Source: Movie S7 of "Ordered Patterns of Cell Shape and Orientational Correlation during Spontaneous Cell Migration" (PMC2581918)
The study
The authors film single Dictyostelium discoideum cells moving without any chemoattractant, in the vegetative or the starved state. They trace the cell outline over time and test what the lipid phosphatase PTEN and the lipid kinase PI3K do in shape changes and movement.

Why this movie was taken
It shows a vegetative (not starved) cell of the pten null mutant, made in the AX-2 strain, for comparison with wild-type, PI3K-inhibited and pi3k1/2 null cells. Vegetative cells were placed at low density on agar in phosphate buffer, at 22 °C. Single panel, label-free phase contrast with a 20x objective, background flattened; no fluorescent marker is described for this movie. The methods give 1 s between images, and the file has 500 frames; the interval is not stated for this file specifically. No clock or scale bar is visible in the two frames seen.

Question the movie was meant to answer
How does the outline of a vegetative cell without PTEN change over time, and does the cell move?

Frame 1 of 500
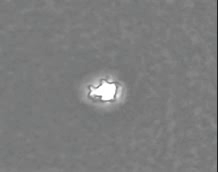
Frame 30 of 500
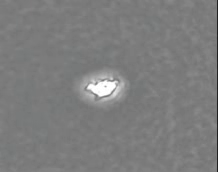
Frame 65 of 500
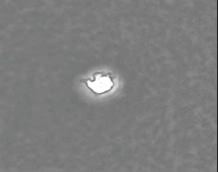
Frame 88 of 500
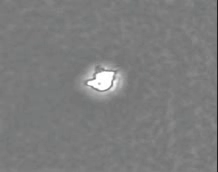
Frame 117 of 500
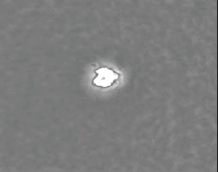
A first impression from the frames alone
The cell creeps broadside along one line, across the axis of its largest projections. Seen: by eye on the sheets, the body's net path lies close to a single line. It goes forward to about frame 130, back by 232, forward to about 396 and back again. Its long axis, when it has one, mostly lies across that line (frames 30, 65, 156, 288-314, 428-471). The largest end cones (frames 143-172, 243-257, 367) point along the long axis and give almost no travel in their own direction, and travel stops while the clearest cone forms. Known: polarised amoebae usually crawl along their long axis, while fan-shaped or keratocyte-like Dictyostelium cells crawl broadside. Inference: opposed end projections may hold each other in a stalemate and stretch the cell, so that weaker, broad protrusion on a flank sets the direction. The axis persists although individual projections turn over, so it may be stored in adhesions or cortical organisation, or imposed by the agar. A stretched image is unlikely because the body is nearly round at frame 271.

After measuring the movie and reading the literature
Apparent sideways crawling may be a stretched picture
A PTEN-lacking amoeba seems to creep at right angles to its long axis, but the movie is probably stretched sideways by about 1.2-fold, and with or without correcting for that, the sideways preference in this one cell is no stronger than chance.

The first reader saw a PTEN-null vegetative amoeba creeping up and down the frame with its long axis across the path, and proposed that opposed end projections stall each other while a flank sets the direction.

What is missing comes first. No square-pixel original, metadata or calibration was available, the exact condition was filmed in only one cell here, and no force or adhesion readout exists. One test in this movie, the decay of the halo around the cell, shows no stretch (ratio 1.02).

In the pixels shown, the geometry is there. Three outlines place the path at 77-79 degrees and the mean axis at 2-3 degrees. The background moves at most 0.2 pixels, so the cell travelled. But only 40-46% of 15-frame steps are more than 60 degrees off the axis, where chance gives a third. Shifting the axis record in time leaves alignment nearly unchanged, so turns and shape changes are not linked. One average axis against one average path remains, with p of 0.22-0.41 before any correction. That alone leaves broadside crawling undemonstrated.

The axis itself is probably mostly a picture effect. In 4 of 5 other movies, of different genotypes, cells also average within 18 degrees of horizontal. Image spectra are stretched in x in 6 of 6 movies (1.10-1.30), background speckle in 5 of 6, and bright fringes in 2 of 2 measurable movies. The raw outline, roundness 0.71-0.73, approaches the paper's mean of 0.80 when x is divided by 1.2 (0.82-0.84). Against this stand S1's axis and speckle, S3's equal elongation in both directions, and the halo result. I put stretch at about 70%. Corrected, median aspect ratio is 1.14-1.22 and broadside p is 0.11-0.31.

The cone claim is partly wrong: in 2 of 3 episodes the body core moved 2-3 pixels toward the cone.

None of five other movies moves broadside. The paper describes such cells as slow and weakly polarised. Its shape-movement plots omit this group and are near zero in similar cells; Fig. S3 includes the group but has no movement direction. The nearest known broadside Dictyostelium are fan-shaped, smooth and persistent, unlike this spiky, reversing cell.

The tug-of-war and stored-axis ideas remain untested inference. A weak real bias in this one cell is not excluded.

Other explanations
1. A real axis with weak broadside drift. For: with x/1.2 alignment stays negative in 3 of 3 masks and par2/per2 is 0.68-0.73; equal halo decay in S7 argues against stretch. Against: p = 0.11-0.23 at that factor, one cell, no time coupling. About 15%.
2. Real horizontal axis by chance or agar texture, path unrelated. For: halo result; S3. Against: wider fringes and spectra in x. About 10%.
3. Fan-shaped mode. For: such Dictyostelium cells are elongated across their motion. Against: those are smooth and persistent; this cell is spiky and reverses. Under 3%.
4. Tug-of-war of opposed projections. Mechanism untested (no force or adhesion readout); body shifts toward cones in 2 of 3 episodes. About 3%.
5. Stage drift: excluded if the background texture is in the specimen; shift at most 0.2 px, textures differ between movies.

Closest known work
Nearest opened: PMC2581918 (source) - same cells and same kind of shape-velocity measure, weak coordination in vegetative and mutant cells; S7-type cells not included in those plots. PMC9563996 (opened, passages): fan-shaped Dictyostelium elongated perpendicular to motion, first described in amiB-null cells; same geometry but smooth and persistent. PMC5980085 (opened, passages): crawling-deformation model; its cells migrate along the long axis. Left as new: nothing demonstrated; only a non-significant bias in one cell. Listed by search, not opened: PMC8727941, PMC8666840, PMC6799977, PMC2668753.

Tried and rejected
Drift and duplicate frames (none of note). Three outlines and an eroded-core centroid (same direction of result). Shift and rotate-and-shift nulls. AR by angle in rotating cells: S1 for stretch, S3 against. Halo decay as a stretch gauge: no stretch in S7 or S13, confounded in S1 and S8. Fringe measurement failed in S7 and in parts of S3 and S8. First mask code failed on dim movies. A folder 'other2' of 600 frames was already present; I did not open it and do not count it (mean shape would need 1.37; AR 1.58 horizontal against 1.10 vertical).

